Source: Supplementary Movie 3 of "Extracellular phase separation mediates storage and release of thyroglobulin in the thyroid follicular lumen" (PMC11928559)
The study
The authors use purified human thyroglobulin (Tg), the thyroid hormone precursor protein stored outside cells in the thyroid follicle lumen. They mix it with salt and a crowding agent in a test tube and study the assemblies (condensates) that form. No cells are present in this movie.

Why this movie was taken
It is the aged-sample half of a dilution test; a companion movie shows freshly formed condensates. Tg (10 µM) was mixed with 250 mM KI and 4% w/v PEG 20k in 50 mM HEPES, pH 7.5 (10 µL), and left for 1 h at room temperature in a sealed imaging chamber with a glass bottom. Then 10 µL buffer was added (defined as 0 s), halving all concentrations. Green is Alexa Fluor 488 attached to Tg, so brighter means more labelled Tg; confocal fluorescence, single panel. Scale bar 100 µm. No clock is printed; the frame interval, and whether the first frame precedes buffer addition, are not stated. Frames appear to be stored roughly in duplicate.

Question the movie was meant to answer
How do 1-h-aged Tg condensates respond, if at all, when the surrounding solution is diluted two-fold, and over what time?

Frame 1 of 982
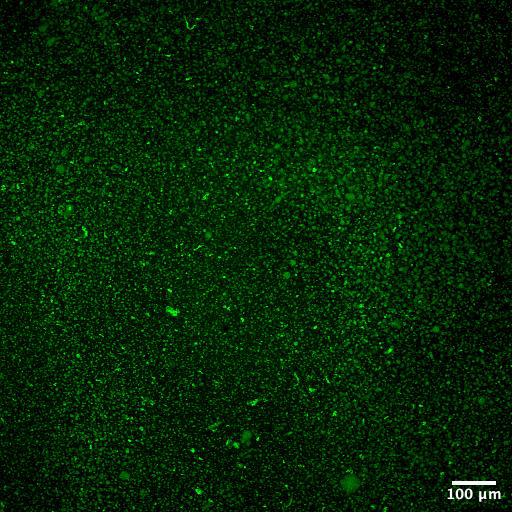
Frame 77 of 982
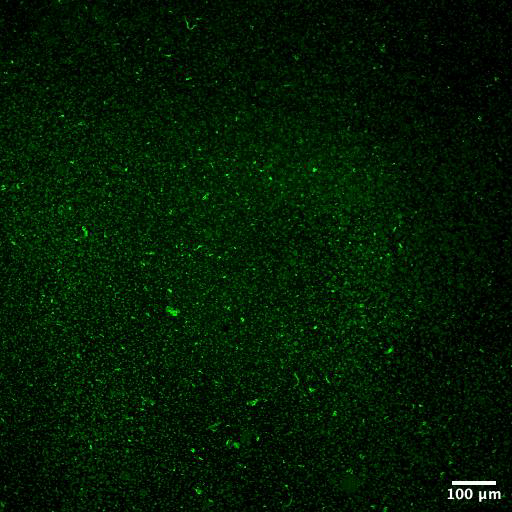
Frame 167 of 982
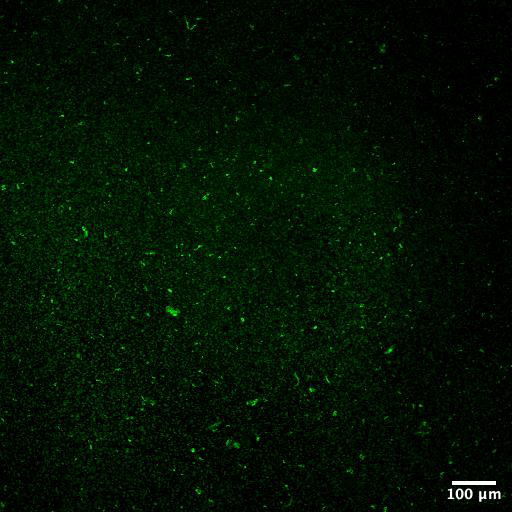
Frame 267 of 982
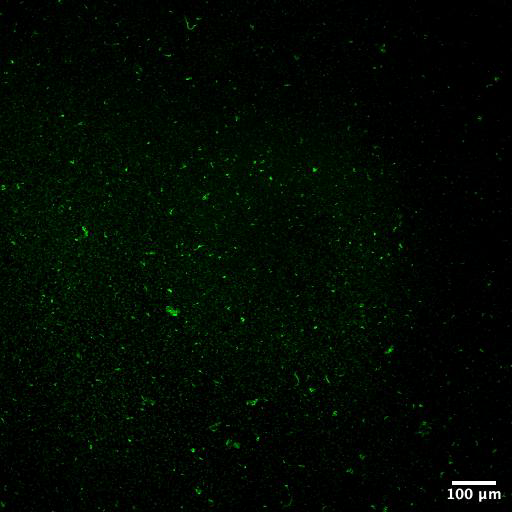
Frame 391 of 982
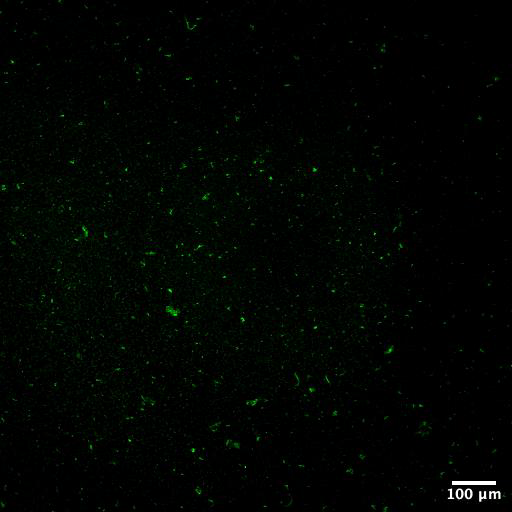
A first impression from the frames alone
Neighbouring Tg assemblies of similar small size have opposite fates. The frames show most fine specks fading in place, while scattered specks of about the same apparent size, a few micrometres away, persist to the end. Neighbours share nearly the same illumination, focus and dilution, so this contrast is hard to explain by bleaching or mixing alone. Inference: after 1 h the Tg condensates are heterogeneous, with individual assemblies either exchangeable or arrested. That would suggest stochastic, seed-driven hardening rather than uniform ageing. Survivors often start brighter, so they may be denser, or may simply stay above the display threshold for longer.

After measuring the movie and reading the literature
Some tiny thyroglobulin specks outlast their dissolving neighbours
When one-hour-old thyroglobulin condensates are diluted, most fine specks fade within minutes while a scattered minority fades much more slowly, but resistant specks also remain after dilution of freshly made condensates, so the movie does not show that ageing made them.

First, what is missing: this field was not filmed before ageing or dilution, and there is no labelled, salt-free or aggregate-cleared control. The cause of the resistant specks therefore cannot be tested here.

What is seen is clear. After an hour, thyroglobulin (Tg) condensates carpet the glass. On dilution most of the carpet fades in place and sparse specks remain. Of 3,624 starting spots, 2,634 keep under a tenth of their contrast at frame 515 and 389 keep over 30%. The specks are fixed structures in a steady field. The split exists at frame 267, before the display reaches black, and none of 742 synthetic fast spots was mistaken for a slow one.

The neighbour claim is weaker than it looks. Of 141 slow spots, 69 have a fast spot within about 23 µm, but only 13 have one matched in brightness and width. Shuffling fates among equally bright spots gives 22, range 15-30, so matched opposite neighbours are rarer than chance and location matters. Survivors usually start brighter, 'same size' means unresolved at 2.3 µm pixels, and survivors fade as well, by a median 39% between frames 600 and 981.

Hardening during ageing is not shown. The one fresh-condensate movie also leaves specks: 32 of its 361 starting peaks coincide with late peaks against 8 in a shifted control, and two large irregular flakes last from its first frame. Yet only 46 of its 121 late specks are visible at the start; others may have settled, been hidden or formed. The aged movie shows more residues at the same grey threshold, but on displays that cannot be compared.

The best account is a soluble layer plus a minority of insoluble labelled particles. One slow class added to the fading layer gives widely spread decays. Evidence against strictly two classes: a two-curve fit was worse than free single exponentials, and late fading depends on brightness.

The paper says 'most' aged dense area dissolved within 10 min and all fresh condensates did. Its Fig. 3 shows specks remaining in both, without comment in the passages read. FRAP shows little exchange at 1 h, yet most material dissolves; slow exchange and lost reversibility might thus be separate steps, but FRAP was not done on these specks. Nearest outside work opened is on FUS surface maturation (PMC11288893). What is left as new is a speck-level measurement, not a new phenomenon.

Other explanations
1. Stochastic or seeded hardening during the 1 h (about 15%). For: paper's FRAP plateau 0.60 fresh, 0.048 aged; possibly more residues than in the fresh movie. Against: residues in the fresh movie; most aged material dissolves despite low FRAP recovery; random condensate-by-condensate fate predicts 22 (15-30) matched pairs, 13 seen.
2. One population with continuous rates, brighter or denser specks lasting longer (about 15%). For: brightness dependence, single-exponential fits better than two fixed curves. Against: two-component ratio distribution and 13 matched pairs. Width shows no relation to fate (rho -0.02), but is unresolved.
3. Regional mixing, adhesion or focus as sole cause (about 5%). For: early decay correlates with local median (rho 0.48) and the shuffled-label result. Against: spread of 0.20 remains after removing the local median; 69 of 141 slow spots have a fast neighbour.
4. Display floor, compression, bleaching or noise as sole cause (about 5%). Against: split at frame 267 with background above zero; 0 of 742 synthetic fast spots called slow. The floor exaggerates late disappearance, and bleaching may explain slow fading of survivors; not separable here.

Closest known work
Nearest: PMC11928559 (opened; source), same data, residue visible in Fig. 3 and implied by 'most'; left as new is only the speck-level measurement and the residue in the fresh movie. PMC11288893 (passages opened): FUS droplets mature at their surface into beta-sheet structure over days to months; same idea of mixed ageing states, but within droplets and without a neighbour-by-neighbour dilution test. PMC12259020 (passages opened): CytR-polyphosphate variants harden, partly dissolve or aggregate; fate differs by variant, not between neighbours. PMC13261584 (passages opened): AtGRP2 condensates resist salt but not hexanediol; no neighbour comparison. PMC8924231 (search entry only, not opened): simulated maturation versus coalescence. Searches found no speck-by-speck Tg dissolution study. That aged condensate samples can contain soluble and aggregated material is general knowledge.

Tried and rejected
Drift, splices and exact duplicates: not found. Random noise: rejected. Display floor as whole cause: rejected at frame 267. Noise turning fast spots into slow ones: 0 of 742. Random mixing of fates among neighbours: not supported, 13 matched against 22 (15-30) expected. Two fixed decay curves per trace: worse than a free single exponential (median residual ratio 0.66). The first match, 72 of 389, was replaced by the pre-floor 13 of 141. Elongation was uninformative, as spots are a few pixels wide and faders merge. Frame interval not measured; about 1.3 s per stored frame follows only if the last frame is the 21 min panel (inference).

